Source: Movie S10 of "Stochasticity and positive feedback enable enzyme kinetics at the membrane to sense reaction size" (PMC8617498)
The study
The authors rebuild membrane signalling reactions without cells, on flat supported lipid bilayers on glass. Enzymes in solution act on lipids or on Ras protein at the membrane, and the reactions are followed in membrane areas of different size.

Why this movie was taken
It follows one Ras activator, SOScat (the catalytic domain of SOS, 2 nM), which exchanges the nucleotide on membrane-bound Ras, turning Ras-GDP into Ras-GTP. The greyscale signal is 10 nM Alexa647-RBD(K65E), a fluorescent Ras-binding domain that binds Ras-GTP from solution, so brighter membrane means more Ras-GTP. Chromium lines on the glass divide the bilayer on the left into square corrals, about 5 × 5 µm; the right side is open, undivided bilayer. Molecules diffuse within a corral but cannot cross its barriers, and all regions share the same solution above. Scale bar 10 µm. The printed clock runs from 00:00 to 34:40 (read as min:s), about 10 s per frame over 209 frames.

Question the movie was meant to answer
How does the Ras-GTP signal change over time in the corrals and in the open bilayer, and how do the two regions compare?

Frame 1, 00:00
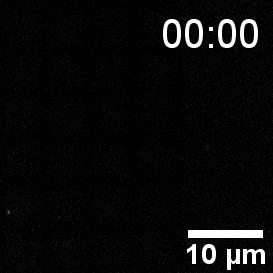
Ras sits anchored in a fluid supported bilayer and carries either GDP or GTP, and SOScat must come down from solution to swap one for the other. From other work, SOS has two Ras sites: a catalytic site that pries nucleotide out, letting GTP from solution replace it, and an allosteric site that must hold Ras for SOS to work. SOScat reaches the membrane mainly by binding Ras and strongly prefers Ras-GTP, so product can recruit more enzyme, although each engaged SOS works equally fast with either Ras form in its allosteric site and can activate hundreds of Ras in one visit (PMC11480760). At 2 nM, recruitment is probably rare and random at first. The chromium barriers test how that matters: an SOS that lands in a 5 µm corral can reach only the Ras inside it, whereas in open bilayer it and its Ras-GTP can spread. RBD(K65E) binds and lets go quickly, and so should follow Ras-GTP in real time while competing little with SOS.

At time zero the membrane holds almost no detectable Ras-GTP. RBD signal is near background in both regions, with no corral outlined, so Ras is presumably still nearly all GDP-bound. A single faint speck at the far left could be one bound RBD or a small aggregate; it does not show that exchange has begun.

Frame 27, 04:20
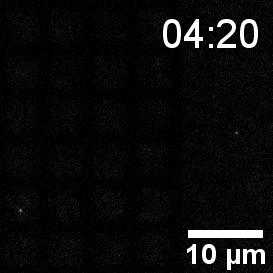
Ras activation is still in its slow starting phase: the membrane gains only a trace of Ras-GTP in over four minutes. RBD signal creeps up until the corrals are faintly outlined against their signal-free barriers, with the open bilayer about equally dim. No corral has clearly pulled ahead, so there is no sign yet of an SOScat driving one into rapid activation. With little Ras-GTP to fill its allosteric site, SOScat probably engages rarely and briefly. Weak SOScat-driven exchange could explain the faint rise, but so could spontaneous exchange or nonspecific RBD binding.

The bright speck at the far left shifts position but stays within one corral, as expected for something riding in fluid membrane behind working barriers. Its persistence makes my earlier suggestion of a single bound RBD unlikely, since this mutant should let go quickly; a small membrane-bound aggregate fits better. Another speck appears intermittently in the open bilayer, and the membrane around neither brightens, so neither marks a spreading activation site.

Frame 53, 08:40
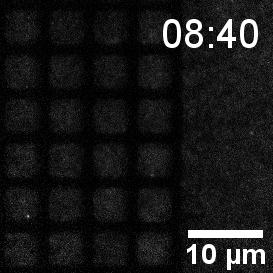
Ras activation takes off across the whole membrane at about five minutes: RBD signal gains about seven times as much in this interval as in the first four minutes, without a sudden jump. The rise steepens steadily, the signal above its starting level doubling roughly every one and a half to two minutes. A fixed amount of equally active enzyme would give a straight or slowing rise, and upward curvature in such traces has been read as Ras-GTP-driven feedback for full-length SOS (PMC9181613). Here it fits Ras-GTP holding more SOScat on the membrane, though gradual arrival of SOScat would also curve upward.

The corrals brighten almost in step, and the open bilayer keeps pace, dimmer in a strip beside the grid and as bright as the corrals farther away. Ras-GTP cannot cross the barriers, so each corral must be activating its own Ras. My earlier suggestion of rare, random recruitment now looks less likely: a few long-lived SOScat molecules should leave some corrals bright and others dark. Probably many brief SOScat visits average out, even within 5 µm. Each corral is fairly evenly lit inside, as expected if diffusion mixes Ras-GTP within seconds.

The wandering specks, including a new one in a corral beside the open bilayer, seed no local brightening.

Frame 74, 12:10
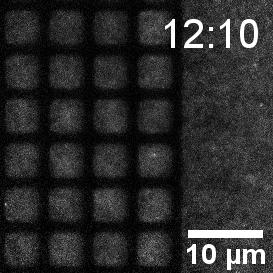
Ras activation reaches its fastest pace: in these three and a half minutes the membrane gains nearly one and a half times as much RBD signal as in all the time before. The acceleration itself has ended, since the rate climbs until about 11 minutes and then holds. Feedback fits the climb, because new Ras-GTP can recruit more SOScat, and the steady pace would follow once dwindling Ras-GDP offsets any further gain in enzyme. A growing amount of membrane-bound SOScat from solution would look similar.

All the corrals keep rising together, with only modest differences between neighbours, and the open bilayer rises in the same proportion, still slightly dimmer on average because of the strip beside the grid. Corral-to-corral chance therefore remains small, so each corral probably receives many activation events.

Inside one corral beside the open bilayer, a diffuse brighter zone becomes clear at about 09:50, and a speck settles in it by 11:50. A speck was wandering in that corral earlier, so it may have become stuck. The faint unevenness of the open membrane keeps much the same pattern from the start of this interval to its end. That favours fixed differences in membrane or illumination over engaged SOScat, whose Ras-GTP should spread within seconds. The far-left speck has stopped at its corral's edge, apparently stuck there.

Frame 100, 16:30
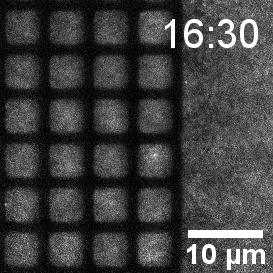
Ras activation is now slowing, although it has not reached a plateau: the rate of RBD gain falls by about two fifths over the interval in corrals and open bilayer alike. The likeliest cause is that Ras-GDP is running down, so each SOScat meets a Ras still worth converting less often; RBD depletion could also contribute.

The open bilayer gains almost exactly as much as the corrals. It remains dimmer in the strip beside the grid and brighter than the average corral in the membrane farthest away, but this gradient was already present during the early rise and has simply scaled up with the signal. A front of feedback spreading through continuous membrane should change the gradient with time, so fixed illumination or Ras density explains it better. Free roaming of SOScat and Ras-GTP has given the open bilayer no visible lead over corrals that must rely on their own molecules.

The corrals still rise together, with modest differences, so none has switched on alone.

The speck in the corral beside the open bilayer stays put for over four minutes, and its halo brightens in proportion to the rest of that corral. An engaged SOScat is an unlikely source, since mobile Ras-GTP should disperse within seconds; a stuck aggregate or membrane defect, or locally brighter illumination for the halo, seems likelier.

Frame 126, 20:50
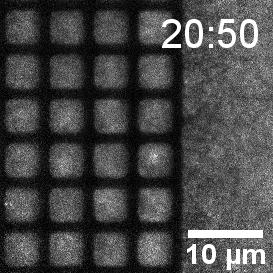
Ras activation has slowed sharply and is close to a plateau in both regions. RBD signal rises by about 14% in the corrals and 13% in the open bilayer over these four minutes, most of it early in the interval. The likeliest reason is that little Ras-GDP remains: once most Ras carries GTP, SOScat mostly swaps GTP for GTP, and no deactivating GAP is listed to reset it. In similar reconstitutions the RBD plateau is taken as full conversion of Ras (PMC11480760). RBD depletion or bleaching could also flatten the curve, so the plateau alone does not prove full conversion.

Both regions slow together and level off at similar brightness, as expected if Ras density, rather than membrane area, sets the ceiling. Modest differences between corrals persist in the same order, probably reflecting Ras density or illumination rather than lagging activation.

The dimmer strip beside the grid also persists unchanged, although mobile Ras-GTP should even it out within a minute or so, which again points to uneven illumination or another fixed cause. The haloed speck remains in place.

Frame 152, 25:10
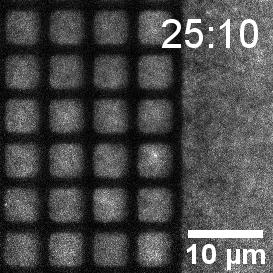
Ras has all but reached a steady Ras-GTP level: RBD signal creeps up by only 2 to 4% over these four minutes, mostly before 23 minutes, in the corrals and in the open bilayer alike. This small late gain fits the last Ras-GDP being converted. SOScat is probably still exchanging nucleotide, but with most Ras already GTP-loaded and no listed GAP to reverse it, further exchange would leave the signal unchanged. The steady level also argues against substantial net bleaching, since RBD(K65E) should be continually replaced from solution, though a limited RBD supply could still cap the signal.

No corral drops out or jumps ahead, and the modest differences between corrals largely remain. This supports a fixed cause, such as Ras density or illumination, over lagging activation. At the plateau, however, any earlier differences in activation speed would be hidden, so only the rising phase can compare rates. The dimmer strip beside the grid persists, as does the haloed speck, whose intensity fluctuates without the signal spreading through its corral.

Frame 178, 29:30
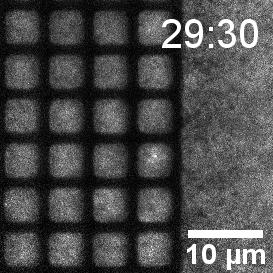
Ras stays at its steady Ras-GTP level: RBD signal shows no net change beyond flicker in the corrals or the open bilayer, extending the plateau to roughly nine minutes. With no listed GAP, and intrinsic GTP hydrolysis by Ras known to be slow, SOScat can probably keep Ras loaded from GTP in solution, so the end state holds in every isolated corral as well as in continuous membrane. No corral reverts or switches, and the same ones remain slightly brighter or dimmer, which still favours fixed differences in Ras density or illumination.

Faint diffuse patches come and go within single frames in the open bilayer, including one beside the grid at the end that is about a tenth brighter than usual. Since they appear when there is little net activation, and leave nothing behind, noise or fluorescent material drifting past is likelier than bursts of SOScat activity. The haloed speck stays in place, still without brightening its whole corral, consistent with a stuck aggregate or defect.

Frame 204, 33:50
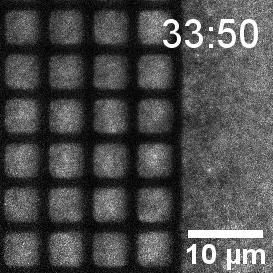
Ras remains at its Ras-GTP plateau, now for about thirteen minutes: RBD signal changes no more than its flicker in the corrals and the open bilayer. No corral falls back or jumps ahead, and the slightly brighter and dimmer ones keep their rank, so no isolated patch of membrane has settled into a different state.

Taken together, confined and continuous membrane follow the same course: a slow start, acceleration, then a shared plateau. Scaled to its own plateau, each region stays within about 2% of the other throughout, so barriers changed neither the timing nor the end state measurably. The accelerating rise fits feedback through Ras-GTP recruiting SOScat but does not prove it.

A new speck appears in the open bilayer at about 32:40, moves roughly one and a half micrometres in half a minute and then holds nearly the same place for about 40 seconds without brightening its surroundings. It is probably an aggregate that landed and became nearly stuck rather than an activation site. The haloed speck in the corral is fainter at the end, within its earlier fluctuations.

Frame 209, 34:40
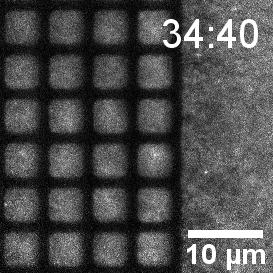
Ras ends the movie still at its Ras-GTP plateau: over these last 50 seconds RBD signal changes no more than its flicker, in the corrals and in the open bilayer, and the brighter and dimmer corrals keep their places. SOScat probably goes on exchanging nucleotide without changing the balance, because most Ras already carries GTP and no listed GAP removes it.

The speck in the open bilayer creeps only about half a micrometre, whereas a freely diffusing membrane-anchored Ras would probably wander many micrometres in this time. That supports a nearly immobile aggregate, and the surrounding membrane stays unchanged. The haloed speck in the corral is clear again, so its earlier fading was only fluctuation.

The membrane therefore finishes in one shared state. Barriers that kept each corral's Ras separate produced neither silent nor runaway corrals here, which suggests that activation by SOScat alone depends little on membrane area at this size.

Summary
SOScat lands on the bilayer from solution and swaps the nucleotide on anchored Ras. RBD(K65E) binds the resulting Ras-GTP reversibly and reports its amount. From other work, SOScat is recruited mainly by Ras and strongly prefers Ras-GTP, so product can bring in more enzyme although each engaged SOS does not itself work faster (PMC11480760). At 00:00 almost no Ras-GTP is detectable, and by 04:20 both regions show only a trace. Activation takes off at about 5 minutes, the signal at first doubling every one and a half to two minutes, is fastest at about 11 minutes, is half complete at about 12 and slows from about 13 onward. By 20:50 it is within about 5% of its final level, and from about 23 minutes it is flat apart from flicker, probably because most Ras carries GTP and no listed GAP removes it, although a limited RBD supply could also cap the signal. All visible corrals rise in step, and the open bilayer follows the same curve. Since Ras-GTP cannot cross barriers, each corral must activate its own Ras. The slow start and acceleration fit positive feedback, but gradual build-up of SOScat on the membrane would look similar.

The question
Ras-GTP rises from near background to a stable plateau in corrals and open bilayer alike, along the same course. The frames at 00:00, 08:40, 12:10, 20:50 and 34:40 show this: no corral stays silent, fires alone or later reverts. Scaled to their own plateaus, the two regions stay within about 2% of each other throughout and reach half-maximum within about 10 seconds of each other. The dimmer strip and brighter far side of the open bilayer keep the same proportions from the early rise to the end, so they are fixed differences, not timing. Companion movies of the same study show what a size effect looks like: with 20 nM SOSHDPC the open bilayer reaches half-maximum at about 83 seconds against about 106 in corrals, and with 2 nM PIP5K kinase domain the open bilayer leads by about two minutes while corrals fire at visibly different times. The movie therefore answers clearly that SOScat activates Ras at a rate that hardly depends on membrane area here. It tests one corral size and one SOScat concentration and cannot show what an opposing GAP would do.

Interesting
1. Corrals differ very little in timing: across 23 corrals the spread is about 7 seconds around a 12-minute midpoint. Each probably receives many short SOScat visits, or few long-lived SOScat molecules would have left some corrals dark. Moderately confident. Count single labelled SOScat molecules per corral and their dwell times, and repeat with less SOScat or smaller corrals to see whether variation grows.

2. The rise curves upward like a self-reinforcing reaction, yet it shows none of the lead by open membrane seen with SOSHDPC or PIP5K. Feedback alone may therefore not be enough to sense membrane area; the enzyme may also have to stay on the membrane long enough, and in small enough numbers, for chance to matter. SOSHDPC carries extra membrane-binding domains, but it was also used at a higher concentration, so the two are not a matched pair. Low to moderate confidence. Compare both constructs at matched overall rates, and measure SOScat density on the membrane during the rise to separate feedback from slow arrival.

3. One corral holds a fixed speck from about 11:50 to the end, in a brighter zone that grows in proportion to the rest of the corral. A stuck aggregate, a membrane defect that gathers Ras or RBD, or locally brighter illumination is likeliest; a persistent activation site is unlikely, since mobile Ras-GTP should spread. Moderately confident. Image labelled lipid, Ras and SOScat there, and bleach the halo to measure recovery.

